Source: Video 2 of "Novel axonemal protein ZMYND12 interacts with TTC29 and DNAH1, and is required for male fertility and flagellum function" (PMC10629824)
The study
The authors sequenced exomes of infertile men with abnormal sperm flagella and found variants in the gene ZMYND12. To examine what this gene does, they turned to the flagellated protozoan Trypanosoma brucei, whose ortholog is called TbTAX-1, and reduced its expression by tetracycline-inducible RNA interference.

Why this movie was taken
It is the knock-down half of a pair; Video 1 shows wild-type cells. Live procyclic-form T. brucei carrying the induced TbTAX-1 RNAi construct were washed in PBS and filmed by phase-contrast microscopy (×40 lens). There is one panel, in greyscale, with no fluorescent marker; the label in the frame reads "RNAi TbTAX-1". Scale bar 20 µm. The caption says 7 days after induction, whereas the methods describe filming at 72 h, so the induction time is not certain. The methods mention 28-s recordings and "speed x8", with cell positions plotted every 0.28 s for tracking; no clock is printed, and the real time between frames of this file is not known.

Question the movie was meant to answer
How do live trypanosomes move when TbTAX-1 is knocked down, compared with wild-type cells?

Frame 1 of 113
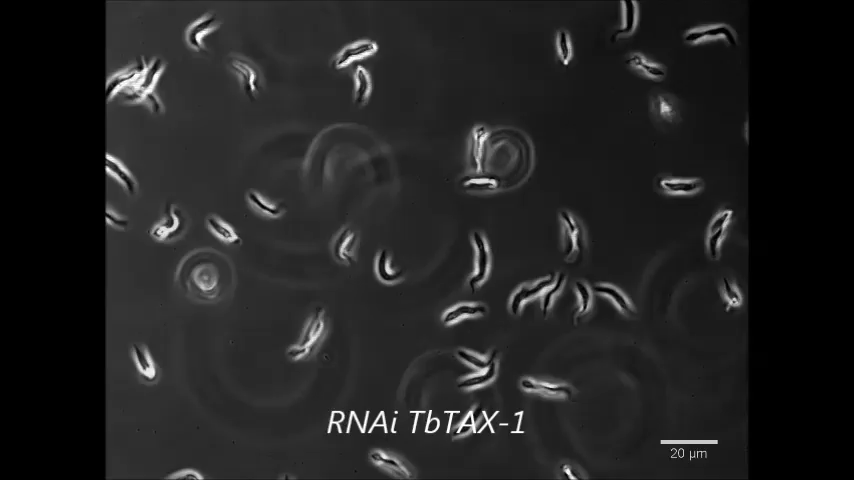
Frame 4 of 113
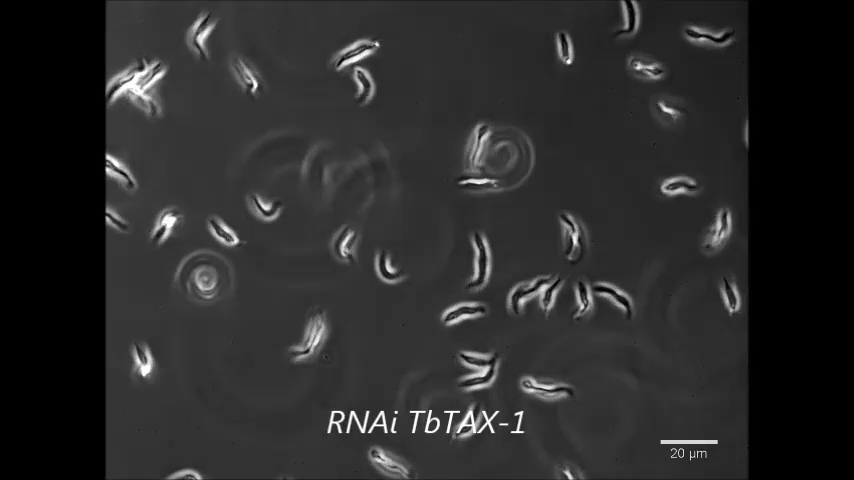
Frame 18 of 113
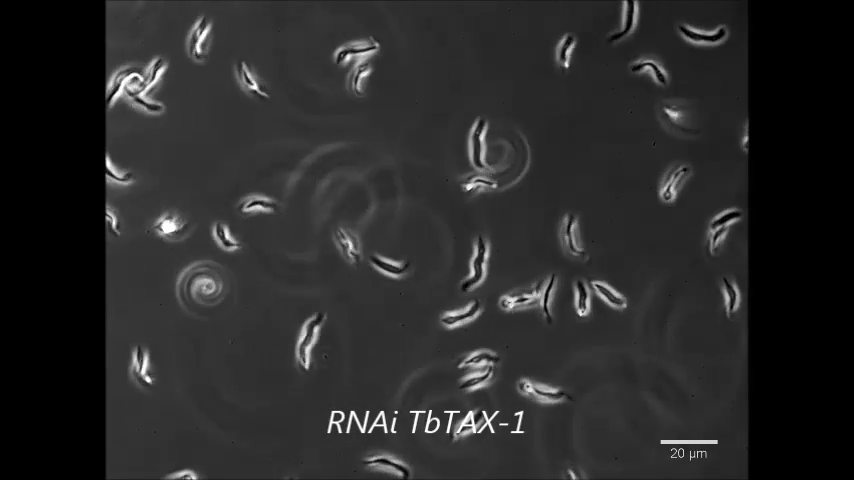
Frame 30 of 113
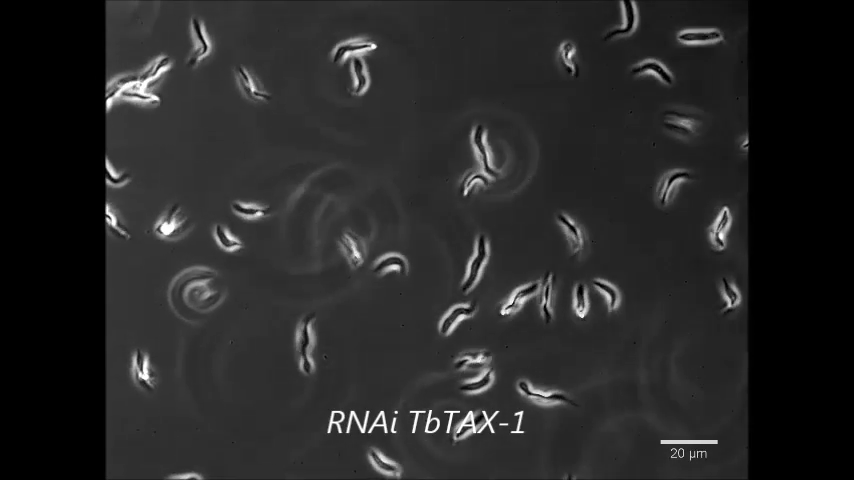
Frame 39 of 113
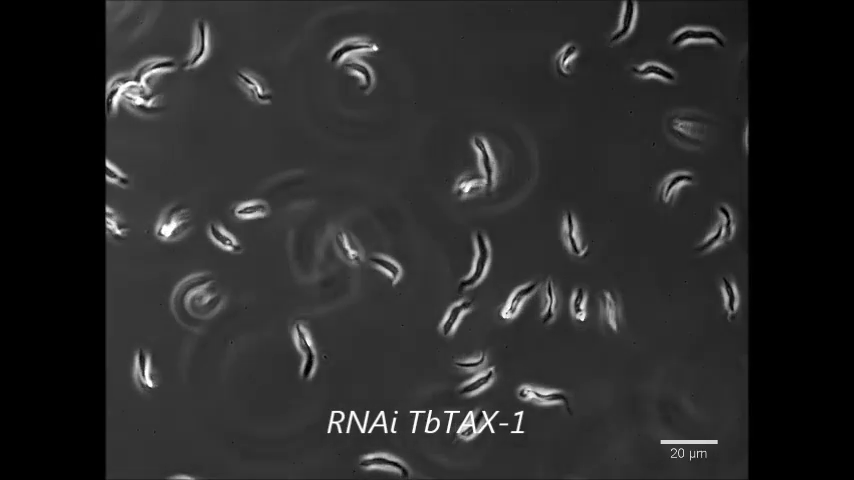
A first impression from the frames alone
Unconnected off-plane cells share a similar slow drift, including a faint deep cell the notes did not count. The large, faint ring pattern left of centre is probably a cell far from focus. It seems to move tens of µm down the field over the movie. After release, the vertical cell and the central-row leaver move the same general way, at very roughly half a µm per frame by eye. Independent swimmers should not share a heading and speed, so the inference is bulk flow that is weaker at the glass. If so, drift inflates knock-down track speeds and true propulsion may be close to zero. The ring pattern might be different cells in succession, and the upper-right traveller takes another course.

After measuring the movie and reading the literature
Loose knock-down trypanosomes share a slow downward drift
In the knock-down movie all 11 out-of-focus or loose cells tracked, and 34 of 40 cells in focus, creep toward the bottom of the picture, which is most simply explained by moving liquid, although the movie has no passive marker to prove it.

Trypanosomes lacking TbTAX-1 still beat but travel little. The first reader suspected that moving liquid carries the loose ones. No passive marker or killed-cell control is available, so flow itself cannot be tested directly.

The observation holds. All 11 off-plane or loose objects tracked have a net downward component, including the faint pattern left of centre, which moves about 38 µm down without a jump. The left ring is weak and two other ring fits are poor. Both released cells show no downward motion while touching neighbours, then go down at 0.65 and 0.50 µm per frame. Of 40 in-focus cells, 34 creep down (median 0.083 px per frame, p=3e-6), whether they lie horizontally (17 of 18) or vertically (17 of 22), so shared steering is unlikely. Six do not. Some cells and specks stay put, excluding stage drift. In the wild-type movie 21 of 38 tracks go down, no clear bias, but fast swimming would hide a weak flow.

Slow bulk flow is the best explanation of this shared component, at about 75%. Several measurements limit it. Background around each released cell moves the same way but more slowly than the cell; unmatched depth and static haloes could cause this, or the cells may swim a little, since they lie roughly along their course. Speed did not rise with blur, so weaker flow at the glass is inferred only from in-focus cells being slower as a group. Headings differ sideways. Tilted sedimentation would look similar.

The inference that drift inflates knock-down tracks is not established. Figure 3E very probably comes from these two movies: its single displaced knock-down track coincides with the upper-right traveller, and its three compact tracks with in-focus cells. But no background flow was detected around the traveller, so its rightward course may be its own. For in-focus cells the bias is only about 3 µm over the movie. The paper's conclusion, loss of progressive movement, is unaffected. 'True propulsion close to zero' is possible but untested.

The source passages searched do not mention drift, and Figure 3-figure supplement 2 and Figure 4 hold no live tracks. The effect is familiar: PMC6615630 subtracts bulk-flow drift and uses killed cells as a passive control, and PMC3358310 reports convection artefacts with T. brucei. This is an ordinary tracking caution, not new biology.

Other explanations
1. Slow own swimming added to, or replacing, drift in loose cells (about 12%). For: the traveller's local background is still, released cells outrun theirs, and both released cells lie roughly along their course (axis mostly 65-90 degrees). Against: 11 of 11 share the downward sign, as do randomly oriented held cells.
2. Sedimentation on a tilted slide (about 8%). Passive and common too; cannot be separated from flow without tracers.
3. Sideways shift from defocus under oblique light (about 3%). It should reverse with the sign of focus change; the released cells blur while the left ring sharpens, and all go down. The left ring's motion is weak, so this is a modest test.
4. Stage or camera drift (<2%). Cells and specks stay put.
5. Entrainment by beating neighbours (<2%). Unlikely with one sign over the field; not tested.

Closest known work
PMC6615630 (opened), nearest: Leishmania flagellar-mutant screen. Drift from bulk fluid flow is seen as mean population movement, modelled as translation plus scaling, and subtracted; formaldehyde-killed cells are the passive control and sedimentation is considered. Same: phenomenon and logic. Differs: species, and correction was applied.
PMC3358310 (opened in passages): T. brucei holographic tracking, convection artefacts in heated microchannels. Differs: 3D, other strains.
PMC5814398, PMC7987620, PMC8777028, PMC4659942: opened by keyword only; no bulk-flow correction in the passages found.
Left as new: only that this particular movie carries a shared drift; nothing new in biology.

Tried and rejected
Explaining the Figure 3E traveller by local flow: background around it is still. Matching released-cell speed to local background: same sign, but the cells are faster. Rise of speed with blur: not significant. One uniform drift vector: sideways motion varies. Specks as tracers: fixed. Along- against across-axis motion of held cells: borderline. Top and right-edge ring fits are weak. One script failed on syntax.

